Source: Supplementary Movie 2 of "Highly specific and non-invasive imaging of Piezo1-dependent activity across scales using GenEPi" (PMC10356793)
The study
The authors build GenEPi, a genetically encoded fluorescent reporter in which a low-affinity GCaMP calcium indicator is fused to the C-terminus of the human mechanosensitive ion channel Piezo1. They test it in single cells, in microtissues grown from stem cells and in zebrafish.

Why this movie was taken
It is part of the description of the microtissue model. Mouse embryonic stem cells carrying doxycycline-inducible GenEPi were formed into embryoid bodies in hanging drops, treated with XAV939 on days 3-5, plated on gelatin-coated dishes from day 4 and differentiated towards cardiomyocytes for about 10 days. The movie is a single greyscale panel that looks like transmitted light, with no fluorescence colour visible, so it shows tissue shape and position, not reporter signal. No drug is mentioned for this movie, and whether doxycycline was given is not stated. The time stamp is in seconds, running from 00:00 to 00:28 (read here as 28 s). Scale bar 20 µm.

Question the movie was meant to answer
How does the differentiated microtissue behave over time, and does this differ between parts of the field?

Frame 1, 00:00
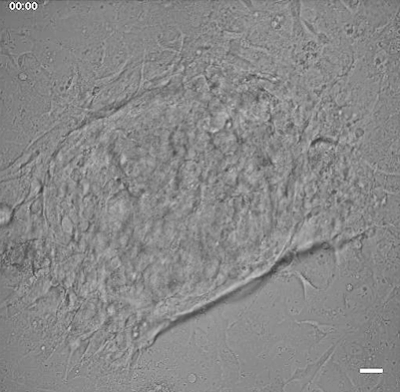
The embryoid body has attached to the gelatin and flattened into a dense, multilayered microtissue roughly 0.3 mm long, with thin, spindle-shaped and spread cells occupying the dish around it. Along one long side the microtissue ends in a smooth, thick, taut-looking edge, probably cells and matrix held under tension between anchor points; at its two ends it frays into elongated cells that grip the substrate. The individual cells inside are packed too tightly to be told apart by refractive contrast, so cell types cannot be assigned here.

XAV939 blocks Wnt/β-catenin signalling by stabilising Axin, and in stem cell cultures this timing pushes mesoderm towards cardiomyocytes. Such cardiomyocytes usually fire spontaneously: each action potential admits calcium, the sarcoplasmic reticulum releases more, and myosin pulls on actin. Gap junctions spread the excitation, so coupled cells shorten together and drag on passive neighbours. That self-generated strain is a natural stimulus for Piezo1, the channel on which GenEPi is built, though reporter activity is not visible here.

A single frame cannot show whether the tissue is contracting or relaxed, so this is a starting point and not yet a known resting shape. Rhythmic, recoiling displacement would indicate beating, and its spread would separate contractile regions from passive or quiescent ones.

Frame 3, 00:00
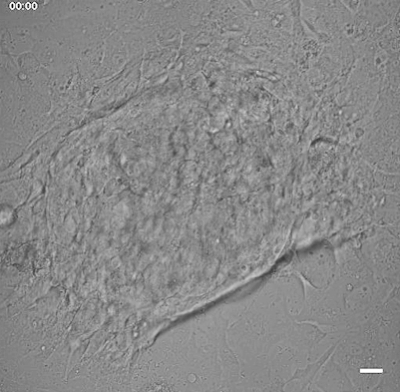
Within the first second the microtissue twitches, most likely as one contraction of coupled cardiomyocytes. The strand joining its taut edge is pulled about 2.5 µm toward the tissue, becoming steeper and more bowed, and the notch beside it sharpens. At the opposite end, the rounded cell and its tethers move about 2 µm inward. Interior cells between these two points shift as well, while cells along the rim opposite the taut edge slide outward by 2-3 µm, as if released from an earlier pull.

The displaced cells form one straight-sided belt across the whole tissue, ignoring its anatomy. That suggests the image is drawn line by line over about half a second, so a shorter twitch is caught only in the lines being drawn. The stillness of most of the long edge therefore does not show that its anchors resist.

Isolated dish cells barely move, which argues against stage drift, and migration or spreading would be far slower. Calcium-triggered actomyosin shortening fits the speed. Some interior change could be cells moving through focus. The inward pull favours shortening, but recoil of this belt has yet to be seen.

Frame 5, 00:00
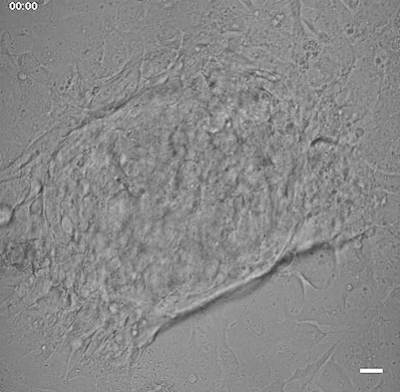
The strand, notch and tethered end recoil, so the previous deformation now reads as the shortening phase of a twitch. The strand leans back to a shallower angle, the rounded cell and its tethers slide back outward by about 2 µm, and interior cells regain crisper outlines. Two ends that were pulled together have been released together, which favours one coupled contraction over cell migration or tearing.

The tissue is not fully at rest, however. The middle of the taut edge and the frayed cells at its far end are now pulled about 1 µm toward the tissue. If the image is built line by line, these regions were drawn roughly 0.6 s after the previous belt, so they most likely report the next beat rather than a delayed spread of the first. The edge is thus movable tissue, not a rigid anchor.

In cardiomyocytes generally, relaxation follows when SERCA and the sodium-calcium exchanger clear cytosolic calcium, crossbridges detach, and stretched titin, matrix and adhesions pull cells back. Isolated dish cells still hold their places, so motion belongs to the tissue. A second pull so soon suggests a fast rhythm, not yet established.

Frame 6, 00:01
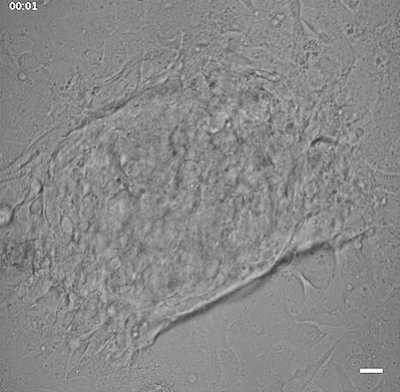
The microtissue is now relaxed throughout, and the frayed margin completes its recoil. The elongated cells where the taut edge meets the dish slide about 1 µm outward, away from the tissue body, and the middle of the edge returns with them by a similar distance. The strand, notch, rounded tethered cell and deeper interior were already back in place and stay there, so this is the end of the second pull rather than a separate contraction.

Stretched adhesions and matrix probably draw these anchored cells back once nearby cardiomyocytes release their tension. The margin need not relax more slowly than the interior: it was simply recorded at the time of a later beat. No part of the image is displaced, which means the tissue stayed relaxed for most of the roughly half second needed to draw it. A beat therefore seems to be short, followed by a longer pause.

Cells at different margins experience pulses of strain, but their different timing on the images does not show that excitation reaches them at different times.

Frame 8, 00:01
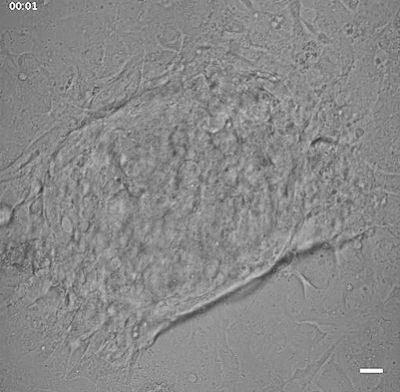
The microtissue beats again, this time visibly at the rim opposite the taut edge. Cells along that rim, and the thin cells and processes just beyond it, are pulled together about 2 µm toward the tissue, in the direction opposite to their recoil during the first second. Their shared inward movement makes a contraction more likely than a change of focus, and shows that these peripheral cells are mechanically tied to the beating mass.

The interior, strand, notch, rounded tethered cell and frayed margin hold their positions. With line-by-line drawing this means only that those regions were recorded after the tissue had relaxed, not that the beat failed to reach them.

Taken together, the displacements so far fit beats roughly every 0.6-0.65 s, the first caught at the rim, the next across the middle, then at the edge, and now at the rim again. Between them the tissue recoils and pauses, as expected in cardiomyocytes once calcium has been cleared and pacemaker-like cells drift back toward threshold. Resting tension probably persists in the taut edge.

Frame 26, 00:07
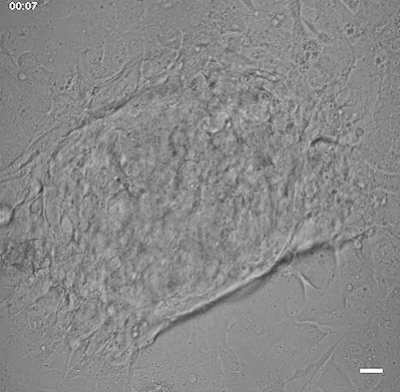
The microtissue beats steadily and returns to the same resting shape each time. About nine further twitches occur between 00:02 and 00:07, each caught in a different belt of tissue because the image is drawn line by line. Allowing for when each belt was drawn, the beats fall about 0.63 s apart, or 95 per minute. The strand beside the taut edge is pulled steep at about 00:04 and 00:06, but these are only the beats during which it was being drawn; others appear in the interior or at the rim.

At the strand's end of the edge the border itself is drawn about 2 µm inward, then springs back. By 00:07 the strand, notch, rounded tethered cell and frayed margin have almost the same positions as at 00:01. The adhesions and matrix therefore recoil elastically, with no visible tearing, creep or lasting shortening.

Isolated dish cells hold their places. Interior cells, strand and edge are all loaded repeatedly, a plausible recurring stimulus for Piezo1, whereas cells lying free on the dish feel little visible strain. Such regular firing suggests spontaneous pacing by one dominant group of cells.

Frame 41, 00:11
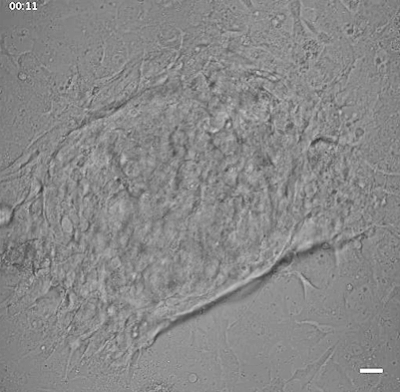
The microtissue is still beating at about 95 per minute, and each beat remains fully reversible. About seven beats fall in this interval. At 00:10 two successive ones are caught: the first pulls cells of the interior and rim on the side opposite the taut edge, and the second, about 0.65 s later, tilts the strand and draws the rounded tethered cell inward by about 2 µm. They look like motion spreading from one region to the next, but the delay equals a full beat, so it does not measure conduction.

Each twitch is brief: displacement lasts about 0.15 s in all, roughly 0.08 s at half its height, and the tissue rests for the remaining three-quarters or so of the cycle. Such short shortening fits small, fast-cycling cardiomyocytes working against an elastic surround.

By 00:11, the strand, notch, rounded tethered cell and frayed margin match their 00:07 positions, and the isolated dish cells have not moved. Adhesions and matrix thus show no visible creep under repeated load. Interior cells that shift may be contracting or merely pulled. Piezo1 probably experiences short strain pulses across the whole tissue, on top of any static tension.

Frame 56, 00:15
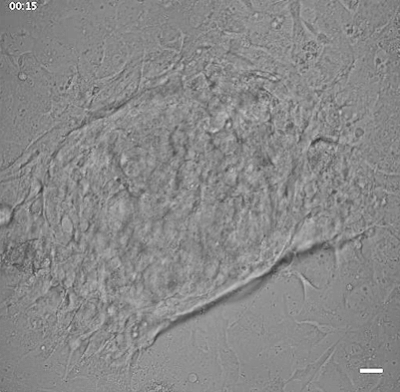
The microtissue keeps the same resting architecture and the same beat of about 95 per minute, with about seven beats in this interval. At about 00:14 cells across the central interior shift by 2-3 µm, and roughly 0.6 s later the middle of the thick taut edge and the notch are drawn about 1.5-2 µm inward. These are successive beats recorded in different belts, so the edge is not spared: it is pulled by the contracting mass and recoils, though less far than the interior.

Coupled cardiomyocytes are probably shortening within the tissue mass while the edge, attached at its ends, follows as an elastic border. Some of the interior change could be cells tipping through focus, and which cells pull and which are dragged remains unresolved.

By 00:15 the strand, notch, rounded tethered cell and frayed margin match 00:11, and isolated dish cells have not moved, while rim cells opposite the edge are already being pulled inward by the next beat. Repeated loading leaves no visible creep or detachment. Piezo1 in interior cells probably meets brief strain pulses, and cells in the taut edge meet smaller pulses on top of any steady tension.

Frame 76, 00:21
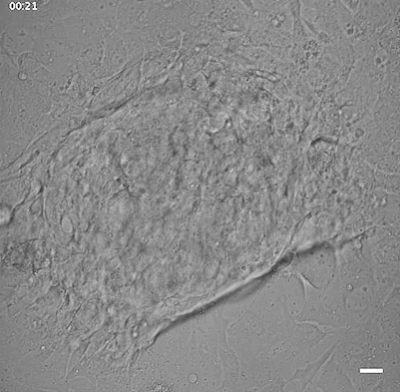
The microtissue is still beating about 95 times a minute, with no visible fatigue or change in its resting shape. Around ten beats fall in this interval, and their displacement is as large as before. At about 00:20, cells in the interior opposite the taut edge are pulled inward by about 2 µm and their outlines change; about 0.6 s later the next beat steepens the strand and shifts the centre, and the one after that, near 00:21, draws in the taut edge and its frayed end. At about 00:18 the notch and nearby edge move about 2 µm. Every part of the tissue therefore joins the beat when it happens to be drawn at the right moment.

Shortening cardiomyocytes probably lift or tilt this thick tissue as well as pulling it sideways. By the last frame, at 00:21, the strand, notch, rounded tethered cell and frayed margin match 00:15, so calcium cycling and elastic recoil reset the tissue after each beat.

A curved outline beside the isolated cell below the edge looks clearer, but is probably an existing thin lamella becoming easier to see, as six seconds is short for such spreading.

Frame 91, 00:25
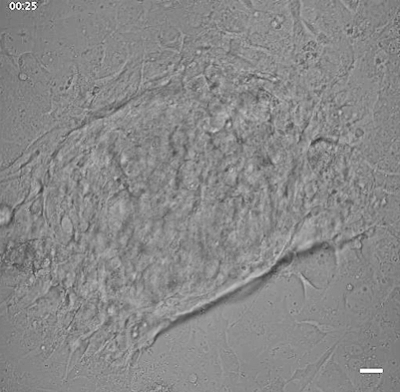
The microtissue beats on at about 95 per minute, with seven beats in this interval, and relaxes between them to the shape it held at 00:21, so its contractile cycle remains stable. At about 00:24 interior cells opposite the taut edge are pulled first, then the strand steepens and cells level with it shift by 2-3 µm, and then the edge and its frayed end draw inward. These steps are each about 0.6 s apart and belong to three successive beats, so they give no evidence of excitation travelling slowly through the tissue. Cells lying side by side in the same drawn lines move essentially together, as expected if gap junctions spread excitation within milliseconds.

At 00:25 the strand, notch, rounded tethered cell and frayed margin match 00:21, giving no sign of lasting stretch or detachment. The curved outline beside the isolated cell has faded again, supporting a change in visibility rather than lamella spreading. The rim opposite the edge and the thin cells just beyond it are pulled together by about 2 µm toward the tissue, so they do join the beat, probably as attached cells being dragged.

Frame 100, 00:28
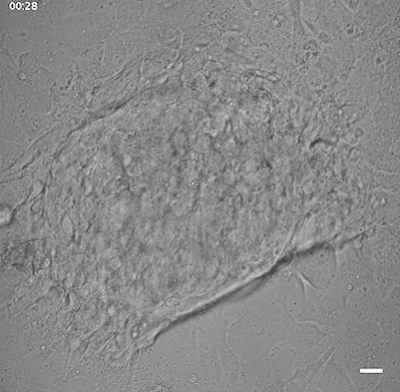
The microtissue contracts about four more times and the movie ends mid-beat. At 00:26 interior cells are pulled, and about 0.65 s later the taut edge and its frayed end draw inward by 1-2 µm. During 00:27 most of the tissue rests while the opposite rim is pulled about 2.5 µm inward by the next beat, and at 00:28 interior cells are displaced again. Adjusted for when each region was drawn, these beats keep the spacing of about 0.63 s, so the pacemaker is as regular at the end as at the start.

At 00:28 cells in the interior opposite the edge shift and change outline, the strand steepens slightly, and cells just inside the tethered end move inward by about 2 µm. The rounded cell and long edge look fixed only because they were drawn after this twitch; both moved on other beats. Isolated dish cells hold still throughout.

Coupled cardiomyocytes thus probably load the interior, rim, edge and attachments in the same short pulses, while cells free on the dish stay unloaded. Piezo1 would experience strain that differs by position, although whether it opens cannot be judged here, nor can the last beat's recoil.

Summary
The differentiated microtissue behaves as a spontaneously contracting, anchored tissue. Coupled cardiomyocytes probably fire together, shorten through calcium-triggered actomyosin, and drag passive cells and matrix, which recoil as tension falls. About 46 beats run from 00:00 to 00:28, spaced 0.63 s apart (about 95 per minute), and intervals vary by only about 2%. Each twitch lasts roughly 0.15 s, or 0.08 s at half height, and displaces tissue by 2-5 µm; the tissue rests for the remaining three-quarters of the cycle.

These times rest on one feature of the recording: the image appears to be drawn line by line, about 0.48 s per image, so each beat shows as a displaced belt only in the lines being drawn. Three beats fit into four images, which is why any one place, including the kymograph line, seems to twitch only about every 1.9-2 s, and why beats seem to pass from one region to the next.

The resting architecture at 00:01, 00:07 and 00:21 is nearly identical, with no visible creep, detachment or fatigue; at 00:28 the tissue is caught mid-beat.

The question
The microtissue beats rhythmically and reversibly. Combining many beats shows that interior, rim, strand, taut edge and tethered end all move together, toward a zone in the interior near the strand end. Movement is largest in the interior and at the rim opposite the edge (about 3-5 µm), smaller at the taut edge (1-2.5 µm) and its frayed end (about 1 µm), and close to zero in isolated dish cells.

The regional part is answered only partly. Without fluorescence, cells that contract cannot be separated from cells that are pulled, and the thick interior can move through focus. Piezo1 probably meets pulsed strain across the tissue, perhaps with steady tension at anchors, but the movie does not test channel opening or reporter activity. In isolated cardiomyocytes, Piezo1 is known to turn stretch into calcium signals (PMC7870949).

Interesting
1. Shortening is not shared evenly. At peak contraction the interior toward the strand end loses about 6-7% of its area, whereas the interior near the tethered end changes by less than 1% although it moves nearly 4 µm, and the margin beyond it is stretched by about 5%. A contractile patch may be dragging passive tissue. Confidence is moderate, because focus changes could add to the apparent shortening; fast calcium imaging followed by troponin staining would test it, and GenEPi imaging could ask whether Piezo1 responds more in the stretched margin.

2. The rhythm is regular and brisk. Other mouse embryoid bodies average 60-70 beats per minute at days 15-16, although 29-40% of wild-type beating areas exceed 90 (PMC5744947), and another protocol gave about 60 at day 12 (PMC10814988). Strong pacemaker-like cells or warm medium could explain it. The rate is fairly certain, its cause unknown; controlled temperature and ivabradine, which blocks the HCN pacemaker current, would help.

3. Cells side by side in the same lines move within about 10 ms of each other, so excitation probably crosses the tissue quickly. Delay along the drawing direction cannot be separated from the scan. Confidence is low to moderate; a fast camera or voltage imaging, with and without a gap-junction blocker, would test it. The same caution applies to any reporter recorded line by line: a flash shared by all cells would light only part of each image.

